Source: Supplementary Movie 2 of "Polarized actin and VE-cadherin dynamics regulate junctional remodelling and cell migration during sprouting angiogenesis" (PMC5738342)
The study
The authors use cultured human umbilical vein endothelial cells (HUVEC), and mouse and rat tissue, to study how cell-cell junctions and the actin cytoskeleton behave when endothelial cells migrate.

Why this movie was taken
It belongs to the scratch (wound healing) experiments. A confluent HUVEC layer was scraped and then filmed live by spinning disc confocal microscopy. The cells express VE-cadherin-EGFP (green), a fluorescent version of the endothelial cell-cell adhesion protein; brightness varies from cell to cell. Left panel: overview; the empty dark area on its right at the start is presumably the scratch. Right panel: cropped area, scaled to 300%; a white box in the overview marks the crop when shown. It is unsure whether the crop matches the overview in place and time in the opening frame. White arrows were added by the authors. The printed clock (hh:mm) runs from 00:00 to 08:52. The file repeats many frames, so playback may pause. Scale bar 30 µm (overview).

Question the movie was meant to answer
How do cell shape and the distribution of VE-cadherin at junctions behave over time after a scratch, and does this differ between parts of a cell's border?

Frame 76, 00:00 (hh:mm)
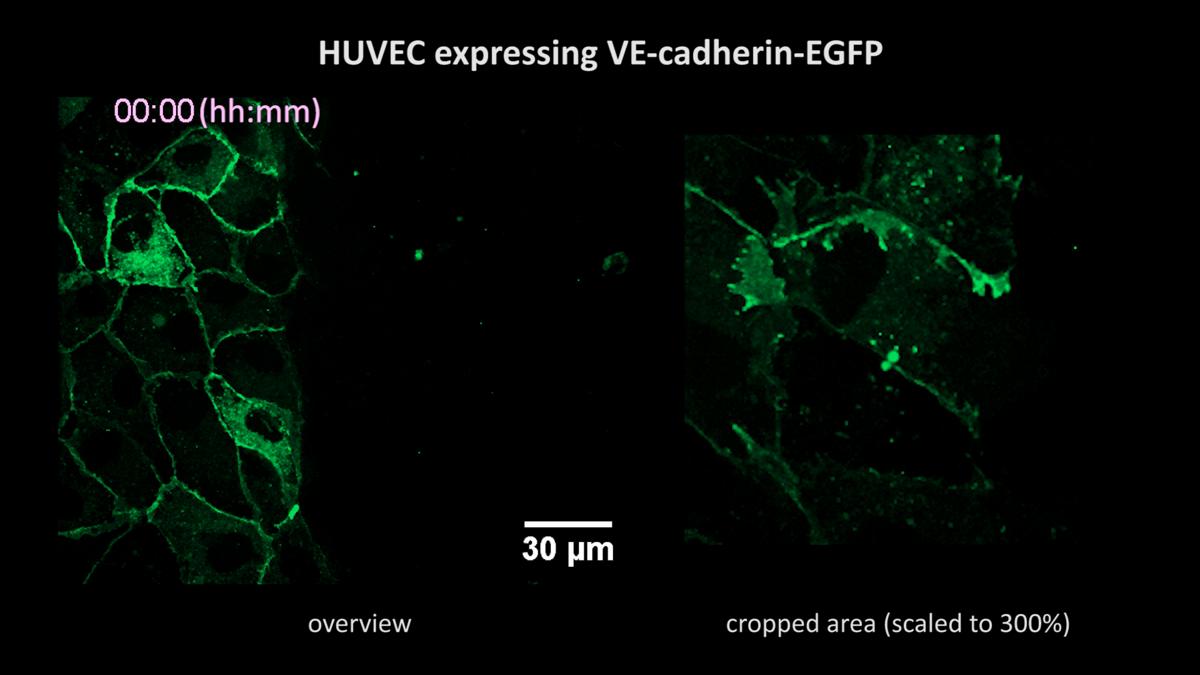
The endothelial monolayer has just lost its neighbours on one side, and its remaining cells are still joined much as in a resting sheet. VE-cadherin on one cell binds VE-cadherin on the next, and its cytoplasmic tail connects through catenins to actin, so the junction both seals the layer and carries tension. From other work, such junctions are constantly remodelled: actin-driven protrusions push membrane under or over a neighbour, new VE-cadherin contacts form in the overlap, and old ones are internalised or pulled apart. The scratch gives edge cells open space, testing whether they can migrate while staying attached, and whether leading, lateral and rear borders remodel differently.

In the overview, VE-cadherin-EGFP forms mostly narrow, continuous lines around polygonal to modestly elongated cells, some slightly jagged. The lines end at the wound margin, where the free membrane carries only faint signal because no partner is there to trap the cadherin. The margin is fairly straight, with no large protrusions visible in this label. Two cells also hold abundant VE-cadherin around their nuclei, probably in secretory or endocytic compartments and reflecting high expression. The cropped panel shows broad, toothed VE-cadherin patches, but it may come from a later time, so I would not assign them to this starting state.

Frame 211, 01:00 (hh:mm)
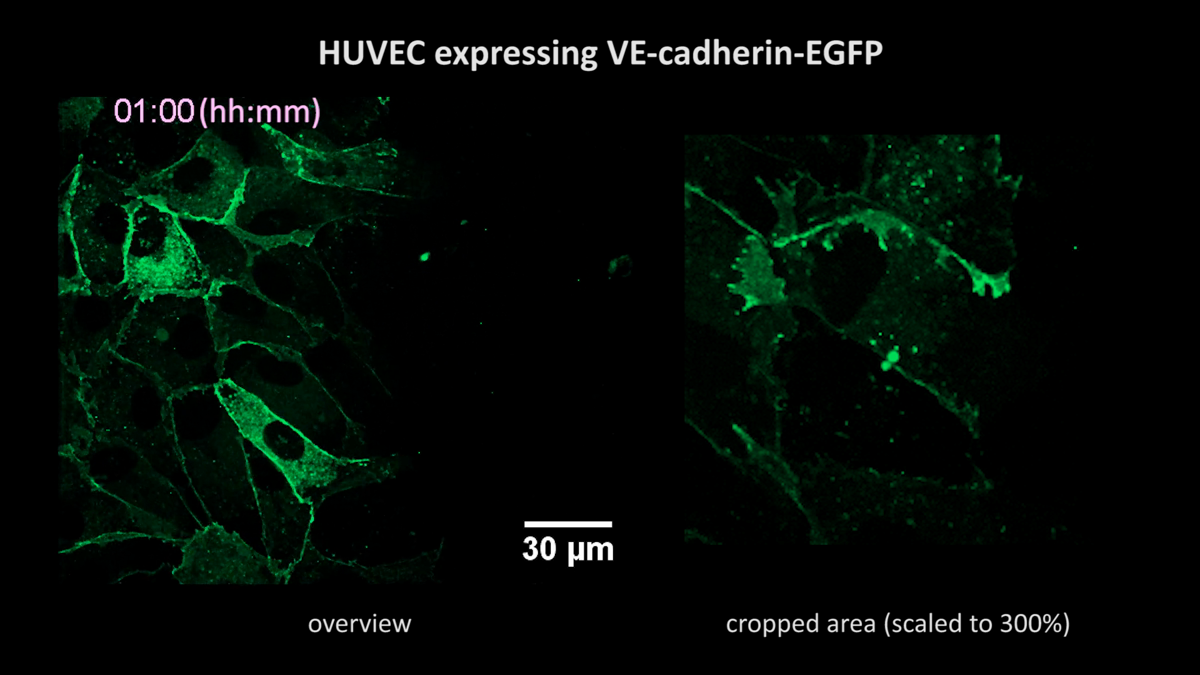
The edge cells have begun migrating by spreading and elongating into the gap while staying joined to the cells behind. Their fronts advance only slightly in the first quarter hour, then extend steadily, reaching tens of micrometres by one hour. In the brightly expressing edge cell, the rear tip stays almost fixed, the nucleus shifts roughly 10 µm and the front goes further, so protrusion leads and the cell body follows. Rac- and Arp2/3-driven actin growth probably powers this, though release of sheet tension may contribute.

Junctions now differ by position. Borders between neighbouring cells lengthen into thin, fairly straight lines along the migration direction, as expected if they are stretched, and their VE-cadherin becomes thinner on the ground: the typical signal on dim cells' borders falls by about a fifth, while the bright cells do not fade. A fixed amount of cadherin spread over more border would do this. Several borders behind the front become toothed, and one near the top widens from a line into a VE-cadherin band, probably where lamellipodia overlap a neighbour and form new adhesions; a tilted contact could look similar.

The cropped panel has not changed at all, so it is a held still and says nothing about this hour.

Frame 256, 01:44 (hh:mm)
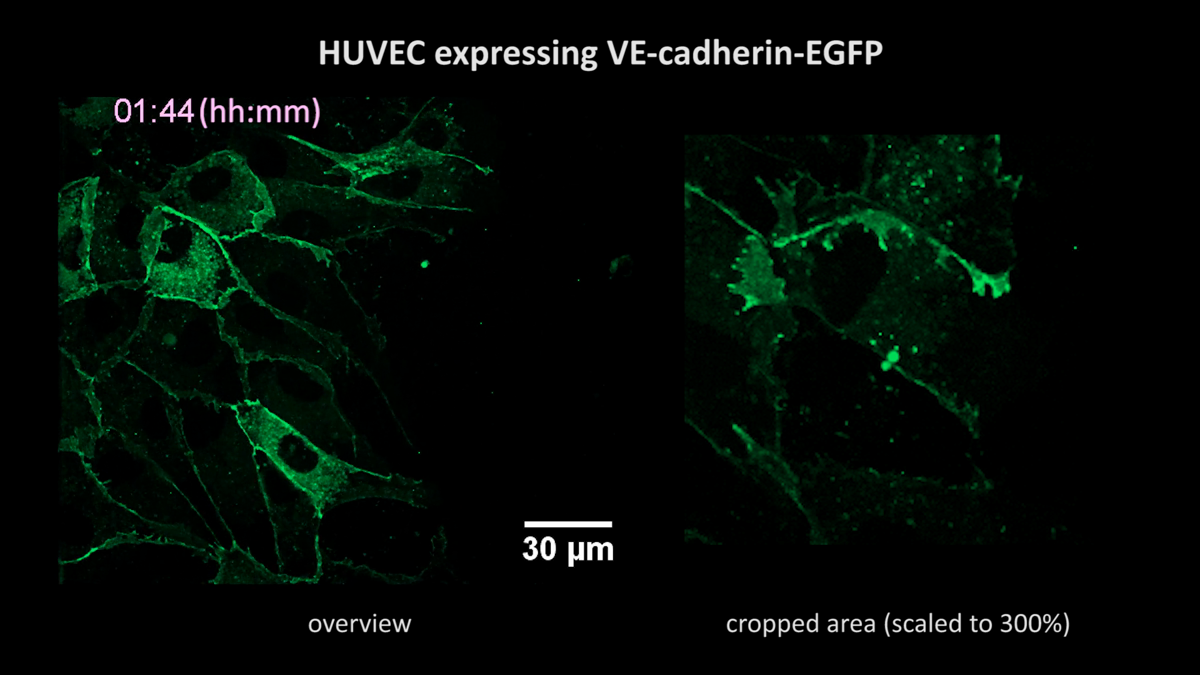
The edge cells are now moving as whole bodies, still attached to their followers. In the brightly expressing elongated cell, the rear tip, nearly fixed in the first hour, advances about 10 µm, slightly more than the nucleus, while the front keeps extending. Rear actomyosin contraction probably drives this. The tip does not simply detach: it changes from a point into a blunt, toothed, VE-cadherin-rich edge, suggesting that pulling and new contact formation coincide there. The uppermost edge cell extends fastest, roughly 20 µm, and a VE-cadherin meshwork spreads over its rear half, probably adhesions in membrane overlapping a neighbour.

Behind the front, the bright perinuclear cell shifts toward the gap. Its leading-side border straightens, whereas its trailing border broadens from a line into a plate. The plate grows backward over the follower as well as forward, so this cell's own rear may be protruding, a follower may be sliding beneath it, or both. The cell above loses its intense band as that border becomes scalloped, so such enrichment is transient. Lateral borders stay thin and continuous. The cropped panel remains frozen.

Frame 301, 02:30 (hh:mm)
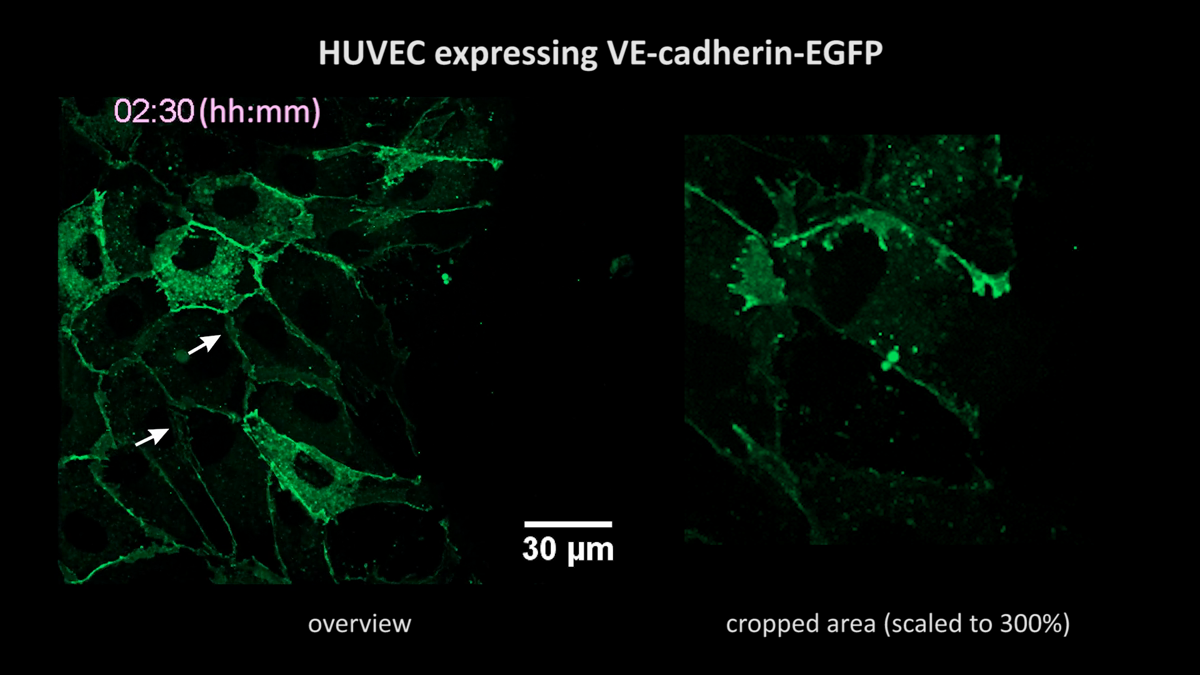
The sheet now moves together, with followers matching or outpacing the leaders. In the bright elongated edge cell, the nucleus advances about 8 µm and the toothed rear about 6 µm, while the front gains only about 4 µm, so the cell body is catching up with its own front. Behind it, the bright perinuclear cell and the cell above it carry their nuclei roughly 8 and 11 µm, obliquely toward the gap. The sheet is therefore moving as a connected group, probably by combining pull from ahead with the followers' own protrusion.

VE-cadherin keeps rearranging without gross loss of contact. The perinuclear cell's straight leading-side border kinks and becomes spiky as the upper neighbour spreads past it, consistent with local slackening or overlap. Its trailing plate persists as a band with short teeth, so this overlap outlasts the interval or is renewed. The uppermost cell likewise keeps its meshwork throughout.

The authors' arrows mark dim follower borders with irregular, partly doubled VE-cadherin lines, perhaps small overlaps. The crop remains frozen.

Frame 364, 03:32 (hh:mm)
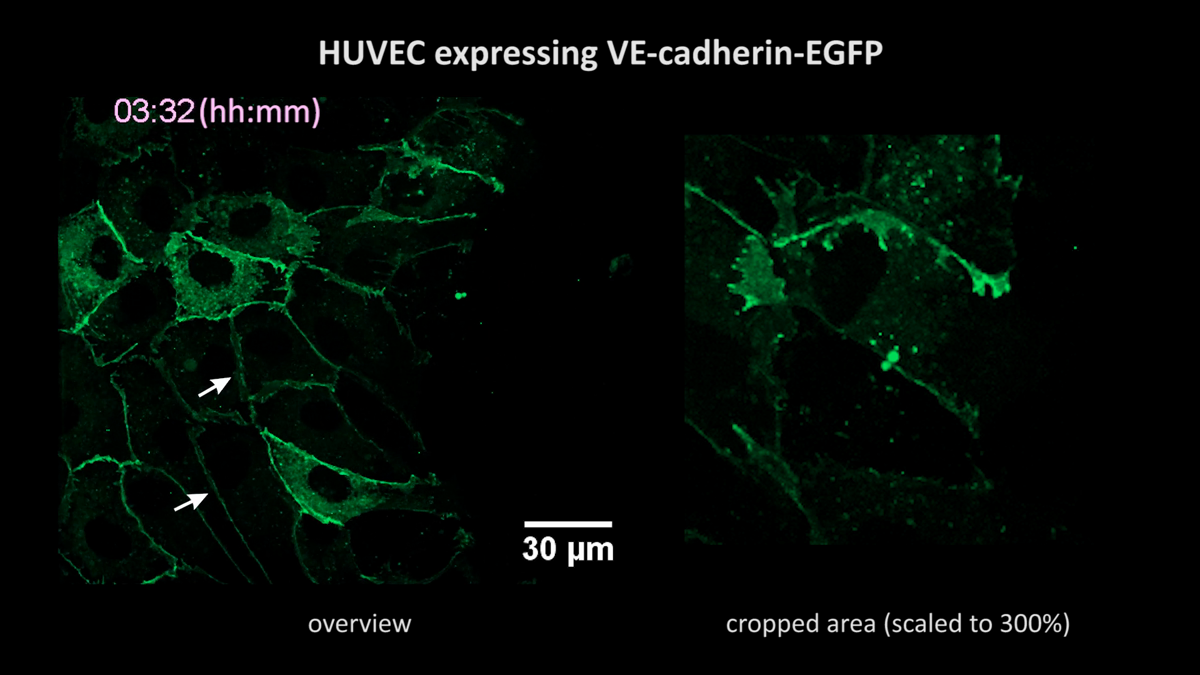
The edge cells and followers now advance at similar speeds, so the sheet is moving as a linked group. In the bright elongated edge cell, the rear tip and nucleus each travel about 7 µm and the front roughly 5 µm, suggesting that rear retraction now balances extension. The bright perinuclear follower's nucleus moves about 9 µm.

VE-cadherin teeth and plates remain concentrated at cell ends, but each is short-lived. The edge cell's blunt, toothed rear resolves into a pointed tip between smooth, bright lines, while the plate behind the dim edge cell above it narrows to a line. Meanwhile, the follower above the perinuclear cell develops a comb-like front, probably small protrusions or adhesions pulled by actin bundles. Their shared lateral border stays comparatively smooth.

The arrowed borders, partly doubled earlier, become thinner and straighter, as if small overlaps resolved under stretch. The uppermost cell's meshwork also shrinks toward a jagged line, so that overlap was not permanent. The crop remains frozen.

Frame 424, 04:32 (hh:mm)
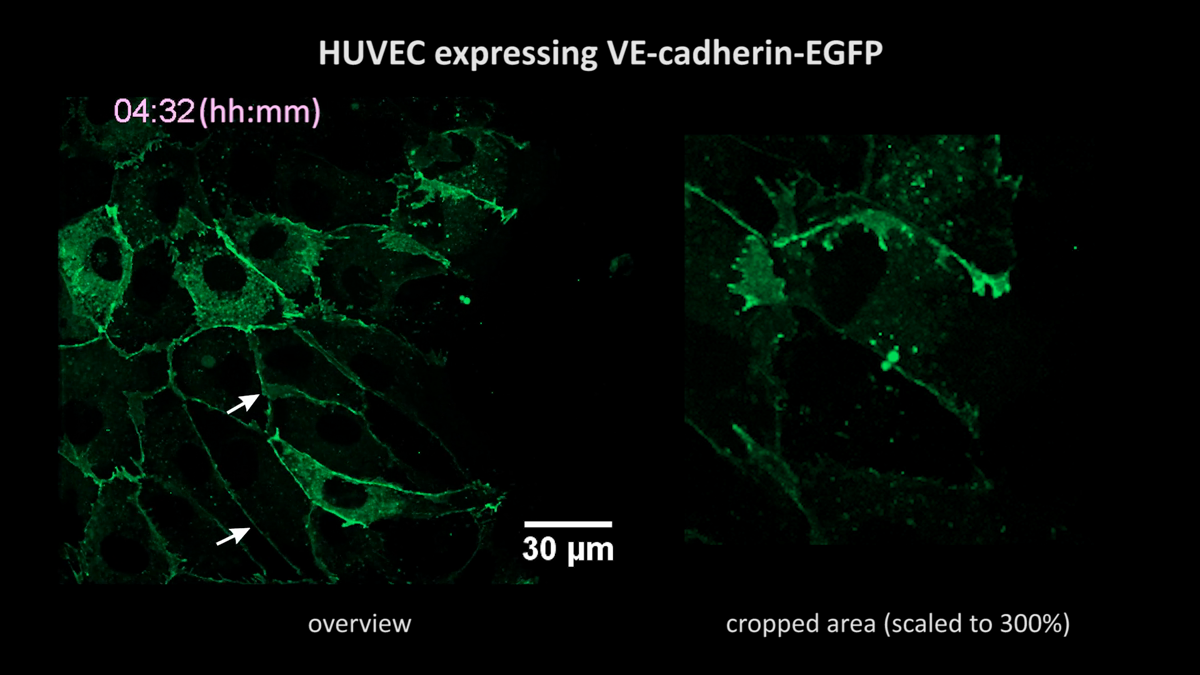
The bright elongated edge cell is stretching again: its front gains roughly 20 µm, its nucleus about 6 µm and its rear tip only about 4 µm. The balance between extension and retraction was therefore temporary, as expected if protrusion and rear release alternate. Among the followers, the upper neighbour's nucleus advances about 10 µm against 5 µm for the perinuclear cell. Their shared border tilts and slides forward as a bright, mostly smooth line, while teeth concentrate toward its ends and along the upper cell's front. Lateral junctions can evidently bear this relative movement without opening.

The upper arrowed border broadens into a faint VE-cadherin plate, then narrows, and similar plates recur on adjoining borders. Its earlier thinning was thus one phase of repeated remodelling, probably protrusive overlap and removal. The lower arrowed border, between cells lying side by side, splits into two strands along part of its length around 04:00 and then becomes a single thin line again, a smaller version of the same cycle. A toothed plate also re-forms behind the dim edge cell below the uppermost one. The crop remains frozen.

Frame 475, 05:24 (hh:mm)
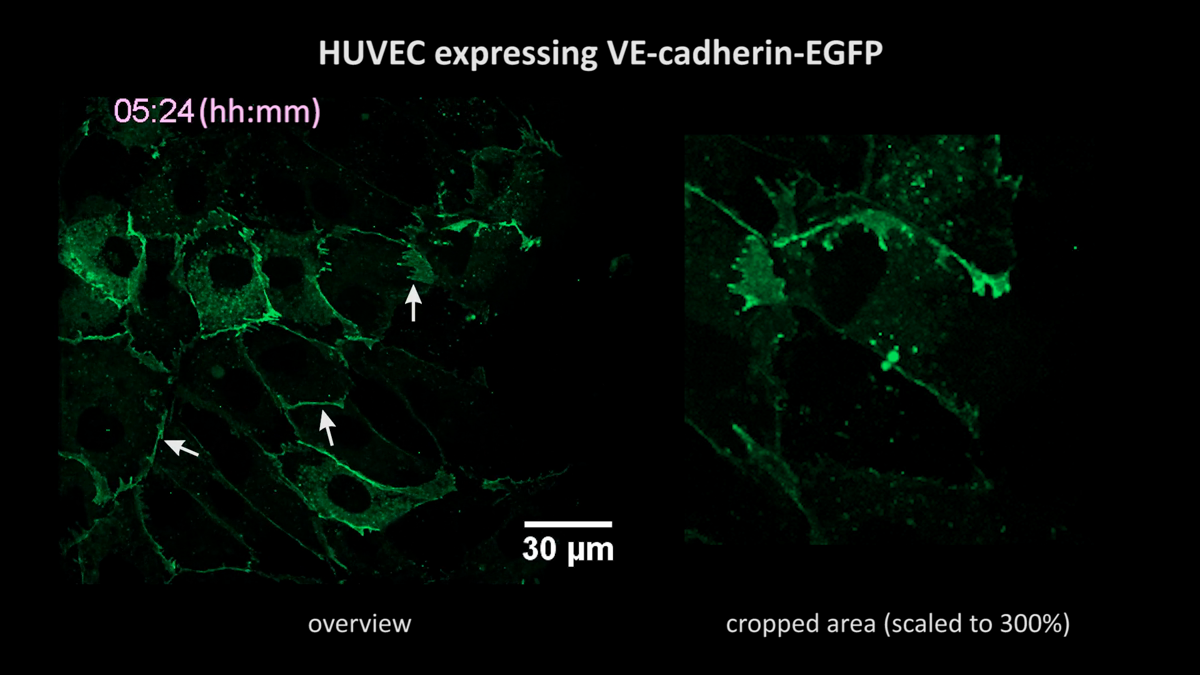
The sheet is now rearranging neighbours as well as advancing. The upper follower slides about 10 µm along the wound and only about 4 µm toward it, into line ahead of the nearly stationary perinuclear cell. Their shared border swings from oblique to more crosswise and stays bright and continuous, with teeth mostly at its lower end. The junction can evidently be reoriented without opening, perhaps by repeated local breaking and making of VE-cadherin bonds.

The bright elongated edge cell pauses: its nucleus barely moves, and its tapered front shortens by about 15 µm into a blunt, broader end, as if protrusion lost adhesion or contraction prevailed. A VE-cadherin strand persists farther ahead, possibly a contact between neighbours or a thin remnant.

The arrows now mark three border states: behind the dim edge cell, a toothed plate that shrank and re-expanded; in the middle, a former plate sharpened into a line around a follower's rounded front; and farther back, a border partly doubled after a plate appeared as the rear cell advanced. Such remodelling therefore extends several rows back. The crop remains frozen.

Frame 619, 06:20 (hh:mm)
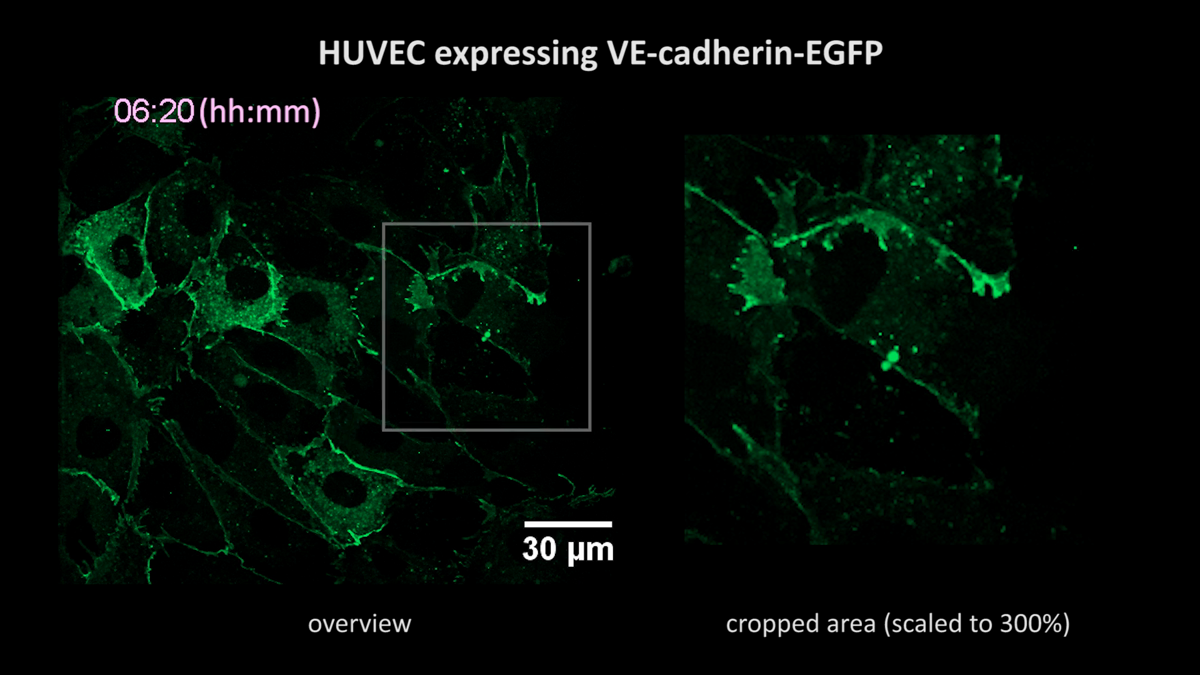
The upper rows are streaming partly along the wound toward the bright elongated edge cell, which gives up its polarized shape. The upper follower's nucleus travels about 14 µm, mostly along the wound, and the perinuclear cell's about 7 µm. The edge cell's nucleus barely moves while its front retracts nearly 20 µm and its rear broadens, perhaps from crowding or lost protrusion. The strand ahead of it lengthens and becomes toothed, favouring a contact between dim neighbours over a remnant.

The upper follower's front changes from a jagged line into separate, parallel VE-cadherin fingers, probably adhesions aligned by pulling actin bundles. The farthest-back arrowed border also fragments, without an obvious gap. The middle one shortens as that follower's front narrows.

The newly shown box identifies the crop as this 06:20 scene. There, the dim edge cell's rear carries a VE-cadherin plate with rearward teeth, whereas its lower lateral border is thin. Its upper border, however, bears teeth toward the front, so the lateral–rear distinction is not absolute.

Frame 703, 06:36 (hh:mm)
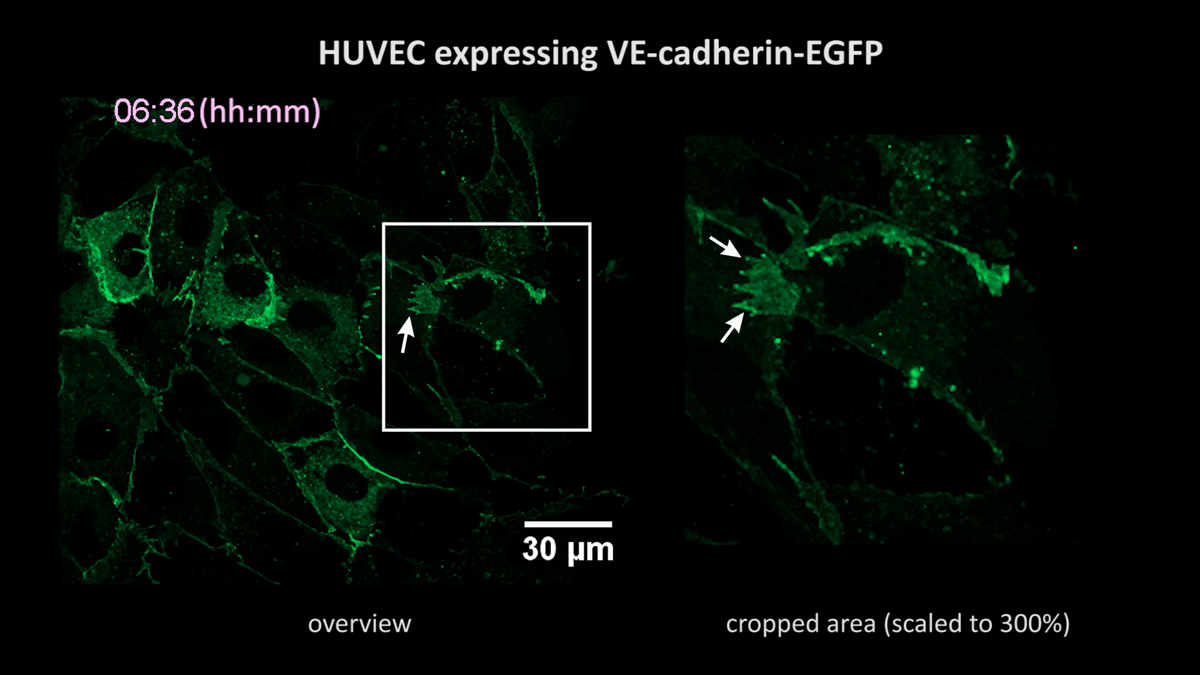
The rear contact between the dim edge cell and its follower is growing as an overlap rather than letting go. The crop is now live, and over 16 minutes the VE-cadherin plate widens from about 8 to 11 µm. Its rear teeth first reach about 2 µm backward, then hold or slip forward slightly, while its forward boundary advances about 2–3 µm, similar to the nucleus. The arrowed teeth become longer and more separate. Probably the follower's lamellipodium slides along the departing cell's rear, with new VE-cadherin bonds forming across the overlap and actin bundles pulling the teeth. A single plane cannot show which cell lies underneath.

The side borders behave differently. The lower one stays thin as the neighbouring cell's front extends about 4 µm, becoming more beaded toward the front. Along the upper border, the bright band dims and withdraws from the three-cell corner, yet a thin line remains beside it, consistent with local remodelling without complete separation.

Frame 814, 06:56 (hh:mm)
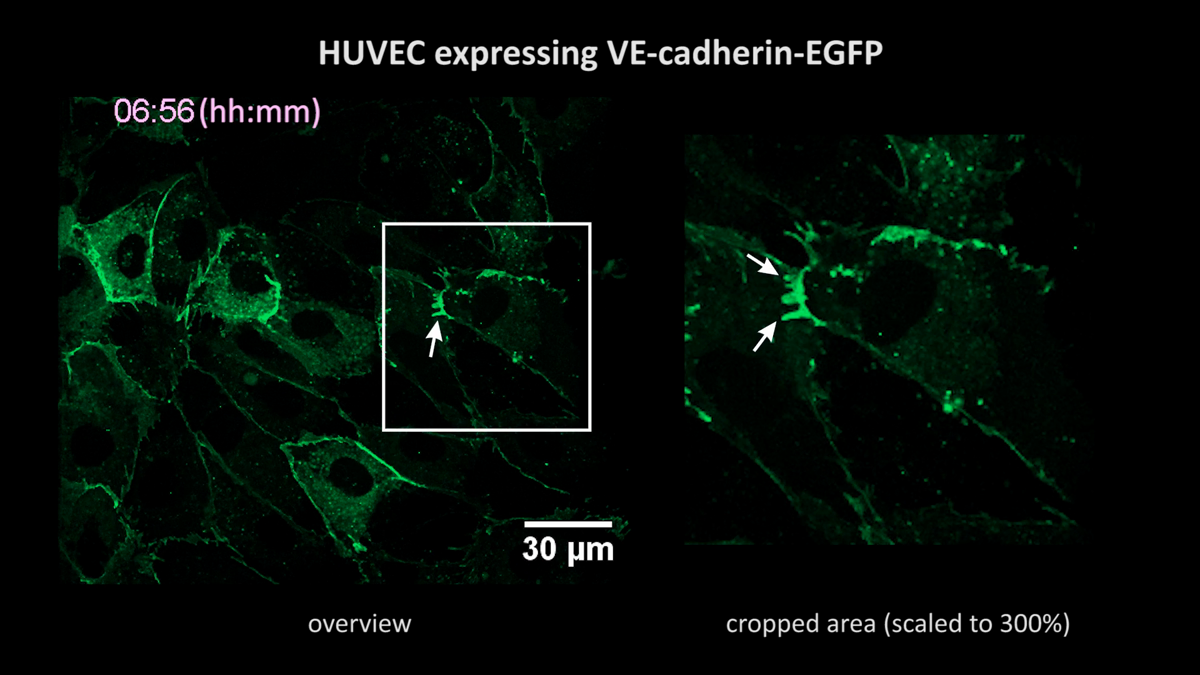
The departing edge cell is now drawing its rear forward, so the overlap that was growing shrinks without the contact being lost. The forward boundary of the VE-cadherin plate advances only about 2 µm, but its toothed rear moves roughly 8 µm, in a fairly steady retraction spread over the whole 20 minutes. The plate narrows from about 11 to 6 µm and ends as a bright bar with rearward teeth. If the forward boundary is the follower's lamellipodial tip, the leader's trailing edge is probably pulled across it by actomyosin, compacting existing VE-cadherin into denser clusters. New recruitment could also brighten it. The nucleus advances about 6 µm, so rear retraction accompanies whole-body movement.

The lower lateral border stays thin and continuous while it straightens and the neighbouring cell's front extends about 10 µm. The upper border remodels more: its bright band retreats forward, leaving puncta behind the nucleus, perhaps contact remnants or internalised VE-cadherin, and its front patch splits into short separate fingers.

